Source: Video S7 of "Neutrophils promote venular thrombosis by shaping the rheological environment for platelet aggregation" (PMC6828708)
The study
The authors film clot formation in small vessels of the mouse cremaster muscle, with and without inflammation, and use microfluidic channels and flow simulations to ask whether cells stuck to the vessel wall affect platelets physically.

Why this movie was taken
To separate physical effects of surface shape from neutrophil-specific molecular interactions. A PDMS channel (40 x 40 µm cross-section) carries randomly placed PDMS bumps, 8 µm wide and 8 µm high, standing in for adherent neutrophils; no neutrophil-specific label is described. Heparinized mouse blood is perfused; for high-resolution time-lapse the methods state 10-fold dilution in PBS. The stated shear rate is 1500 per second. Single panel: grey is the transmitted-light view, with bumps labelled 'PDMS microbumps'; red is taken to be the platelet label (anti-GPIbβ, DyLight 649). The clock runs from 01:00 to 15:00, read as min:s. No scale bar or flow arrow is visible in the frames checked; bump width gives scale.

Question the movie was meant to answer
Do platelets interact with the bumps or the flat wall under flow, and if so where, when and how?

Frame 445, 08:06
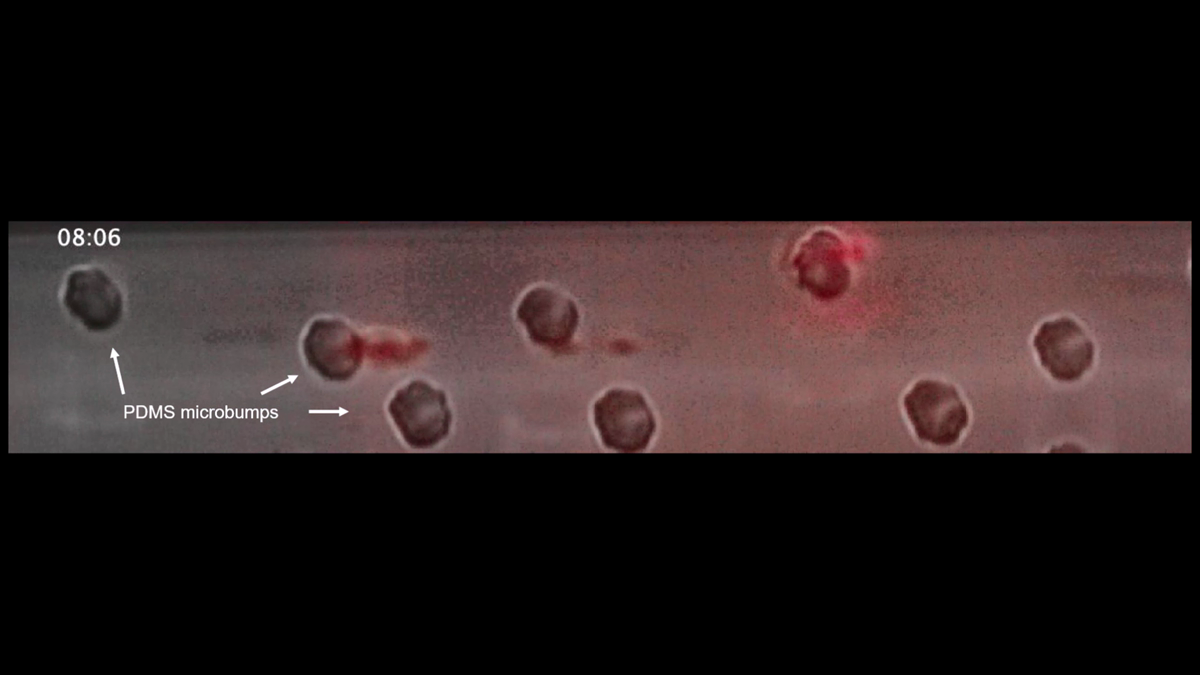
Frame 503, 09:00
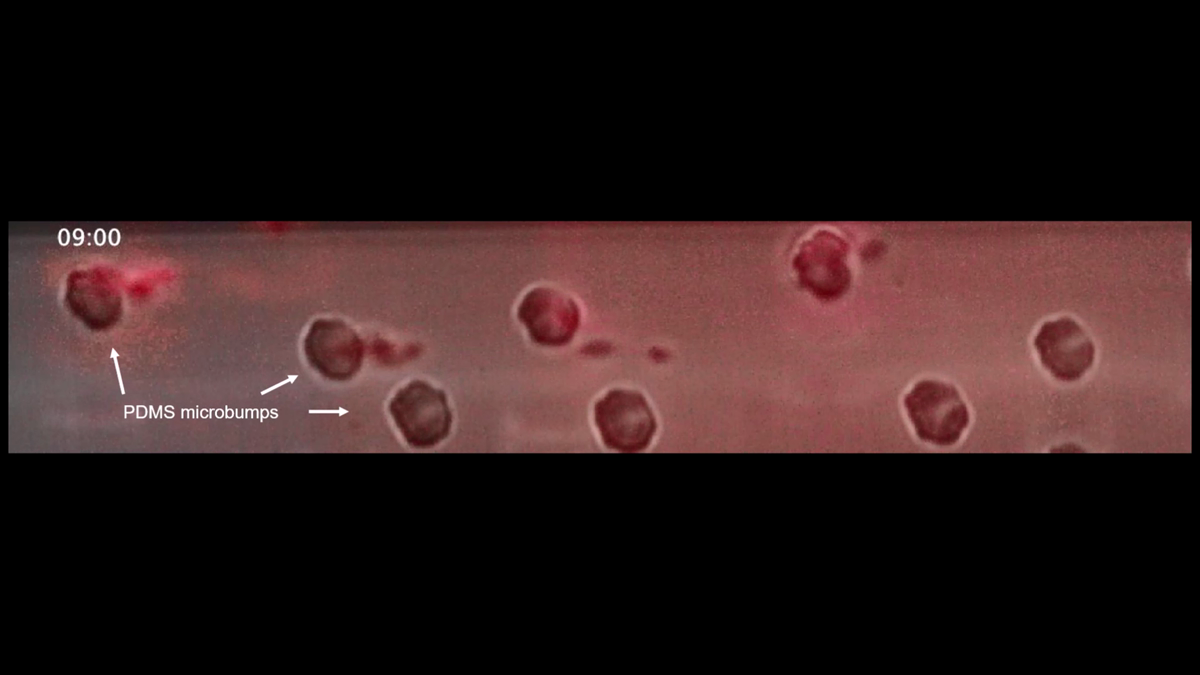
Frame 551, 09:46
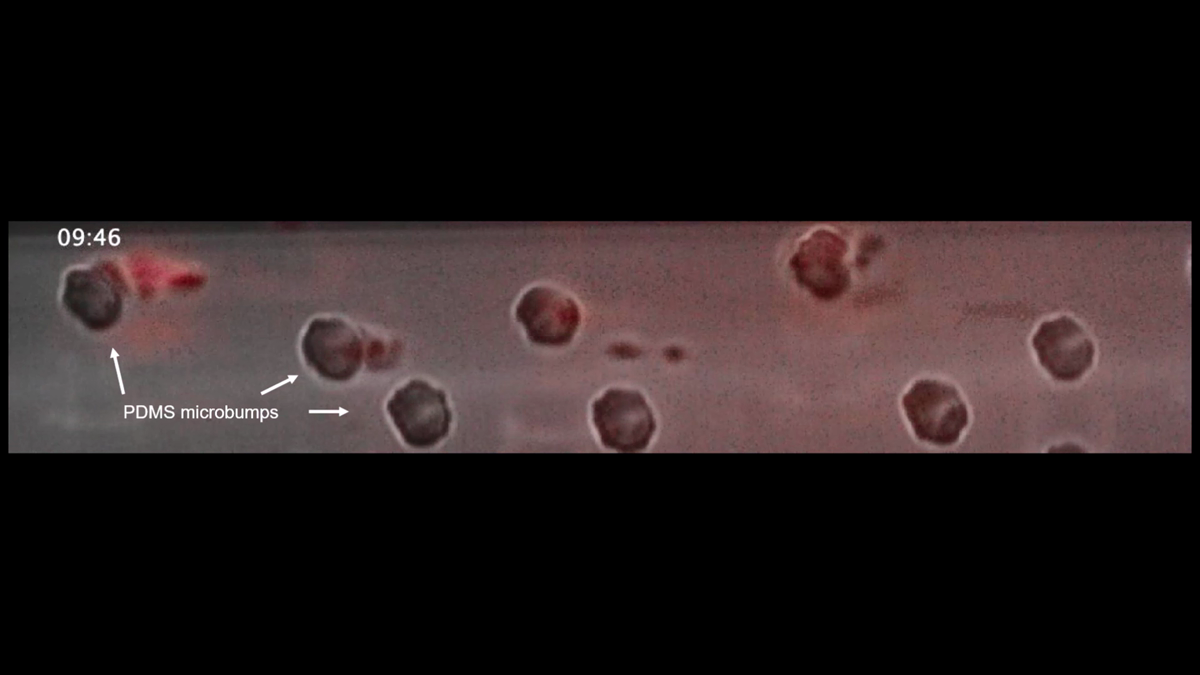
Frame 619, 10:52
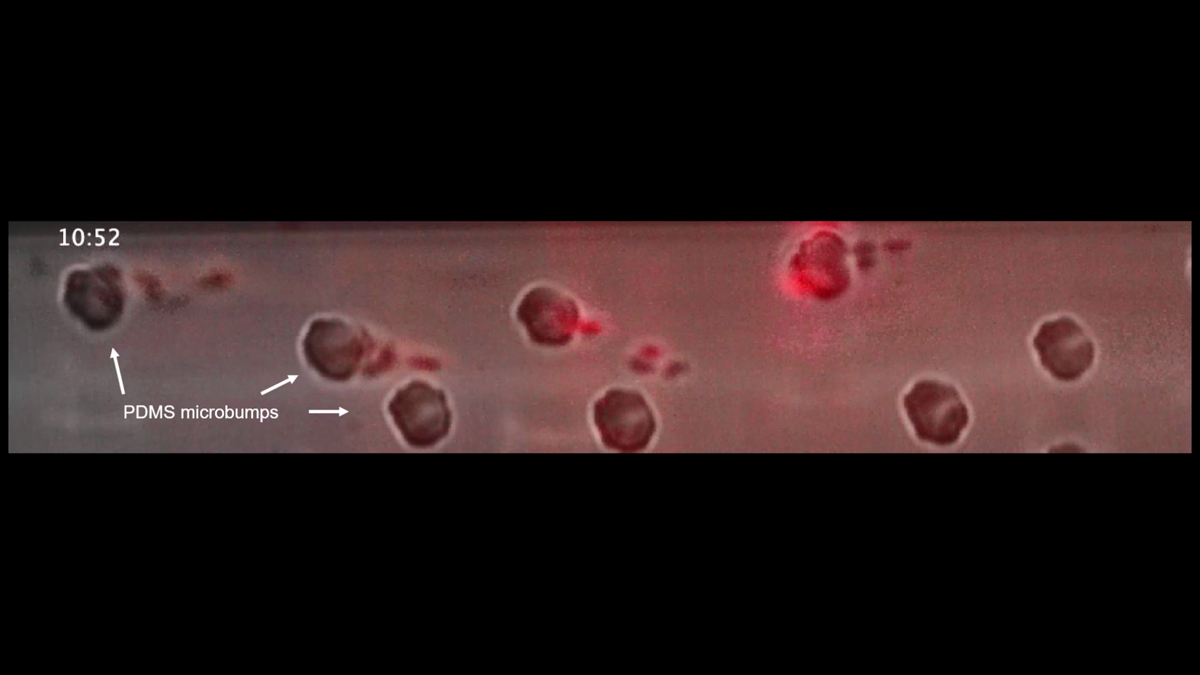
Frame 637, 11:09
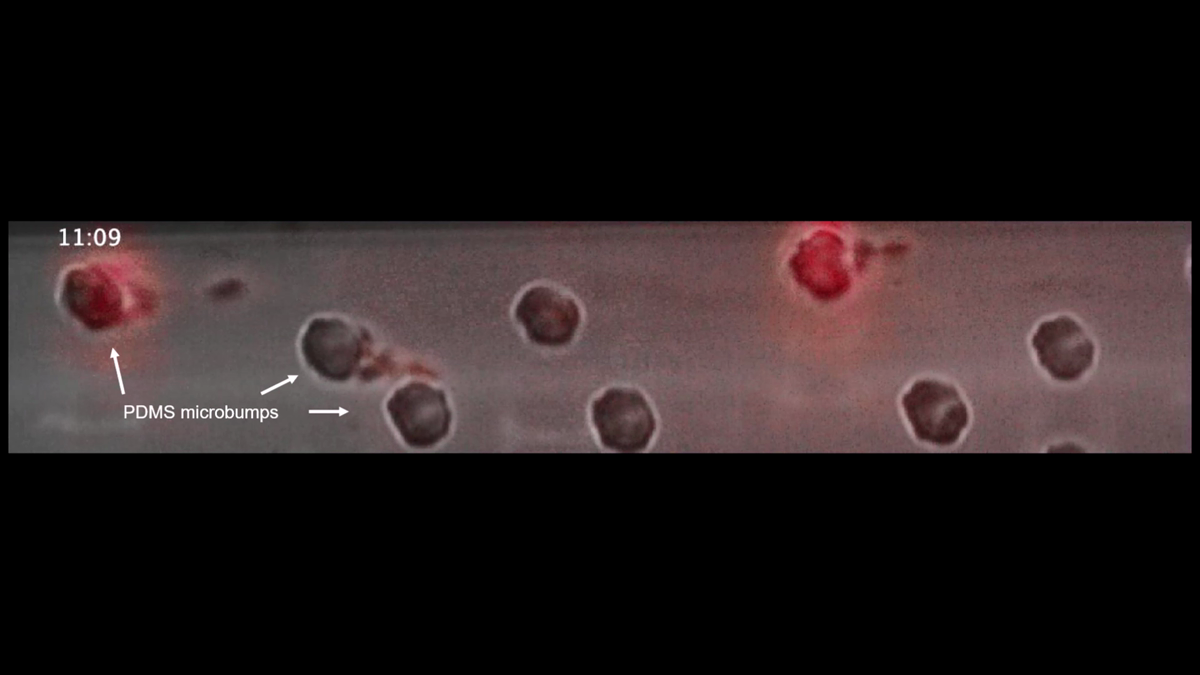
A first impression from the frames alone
Free-standing clumps creep with strong slowing, and the rear one catches up before all are lost. Seen: by rough contact-sheet measurement, the leader advances about 0.15 µm/s between 08:06 and 08:34, about 0.05 µm/s to 09:26, and under 0.02 µm/s to 10:37. The gap shrinks from about 8–9 to about 4 µm. No bump touches them, and all have vanished at 11:09. Inference: slowing creep under roughly constant drag would suit a viscoelastic tether that stiffens or runs out of membrane reservoir, or wall bonds that mature. The rear clump would be on a younger or separate element. My notes recorded the movement but not the deceleration.

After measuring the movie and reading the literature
Platelet pair slides forward, backs up, then vanishes
In the one example seen, two platelet clumps hanging downstream of an artificial bump do not simply creep and slow: they surge as the rear one leaves the bump, twice slide back against the flow together, draw closer overall, and are lost in the same image interval.

What cannot be tested comes first: the movie has no flow record and no tether label, and there is one pair, so the cause of the movement is inferred.

Platelets under flow can hang from the wall on thin membrane strands. The source paper shows this behind artificial bumps and says the strands reach 15 um and let platelets 'rope down' in the stream. The first reader picked out two clumps beyond the middle bump and described a creep that slows strongly while the rear clump catches up. I tracked both clumps in every new image, corrected for stage drift.

Half of the description holds. After a brief opening the gap closes from about 67 to 32 px (9 to 4.4 um if bumps are 8 um wide). Closure starts before a third platelet joins the rear clump, and everything is gone between frames 635 and 637. The leader also ends on a near plateau.

The 'slowing creep' does not hold; the contact sheet had sampled a back-and-forth movement at a few times. The leader first speeds up, about 08:27-08:42, as the rear clump comes off the edge of the middle bump, so 'no bump touches them' fails at the start. Both clumps then travel upstream for about 20 s (leader -14 px, rear -10 px), go forward by 20-26 px, and later travel upstream a second time before being lost. Their steps correlate at 0.95 with a slope near one. Smooth curves miss these swings by about 6 px rms, against about 1 px of drift.

My leading reading, at about 55%, is that both hang on a shared strand anchored upstream which shortens between releases. A faint dark line joins the clumps and is absent there after they vanish, but halos may add to it, and no upstream anchor was seen.

The main rival, at about a third, is a change in the hydrostatically driven flow. Of three other tails during the first retreat, one advanced, one was flat and one drifted back. Around 620-635 s two of the three moved back as the pair did. The tails are shorter and crudely tracked, so flow is not excluded.

The parts of the paper read and Fig. 3 show tethers but not this motion; Fig. S5 was read as a caption only. A 2025 study describes elongation then retraction of platelet tethers at the same shear rate. What remains new is one example of a two-clump chain. Recording flow with beads while labelling membrane and vWF would decide.

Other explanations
1. Channel flow or pressure changes stretching and relaxing elastic tethers (about 33%). For: hydrostatic drive, no flow record, both clumps respond alike. In the first retreat (08:48-09:11) the second bump's tail tip also moved back (about 426 to 418 px, part of a slow retreat from 428 to 402 px over 510-590 s). About 620-635 s the first-bump tip (243 to 234 px), the top-bump tip (885 to 877 px) and the pair leader (683 to 674 px) all moved back. Against: in the first retreat 1 of 3 tails advanced (first bump, 162 to about 174 px) and 1 was flat (top bump, about 883 px); in the last retreat the first-bump tip advanced (233 to 242 px). Tip-step correlations were -0.22 to 0.28. These tails are shorter, bump-held and crudely tracked with a 5-image median, so flow change is not excluded.

2. Smooth viscoelastic creep with stiffening or reservoir exhaustion (about 5%). For: leader plateau. Against: initial acceleration, two reversals, poor fits.

3. Independent wall-bound platelets translocating on vWF (about 5%). For: paper reports vWF patches on PDMS. Against: r = 0.95 and upstream travel.

4. Drift, clump replacement or splice (under 2%). Bumps move about 1 px and tracks continue image by image.

5. Extra drag from the third platelet closes the gap. May contribute after 09:56; closure began about 65 s before.

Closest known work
PMC12335590 (opened), nearest: mouse platelets on vWF at 1500/s form tethers that elongate then retract (84% in wild type), and lengthen again when shear is raised. Same: tether extension then retraction at the same shear. Left as new: a two-clump chain behind a bump, with two joint reversals, seen once and with no tether label.

PMC6828708 (opened): the source; tethers reported, motion not measured in the parts read.

PMC13385270 (opened): platelet tethers under flow, detachment of the body, retraction of unanchored tethers. Differs: integrin tethers low in GPIb; no clump pair in the passages read.

PMC4928115 (opened): neutrophil tethers bear load and breakage gives a forward microjump, a parallel for the surge off the bump. Differs: neutrophils.

PMC8230032 (opened): review of neutrophil tether viscoelasticity; parallel models only.

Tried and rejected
Exponential, power-law and linear fits: none adequate; an explicit stick-slip model was not fitted. First tail-edge tracker jumped to the window border and was discarded; replaced in a check, still crude. Search for a strand upstream of the rear clump: nothing clear above the background gradient. One script ended without output and was rerun in lighter form. Video S4 gave no comparable object. No paper on a tethered platelet pair moving upstream appeared in nine searches of titles and abstracts, a limited search. Earlier wording that the gap shrinks steadily and that no other tail followed was withdrawn: the gap opens first, and some tails moved back at overlapping times.

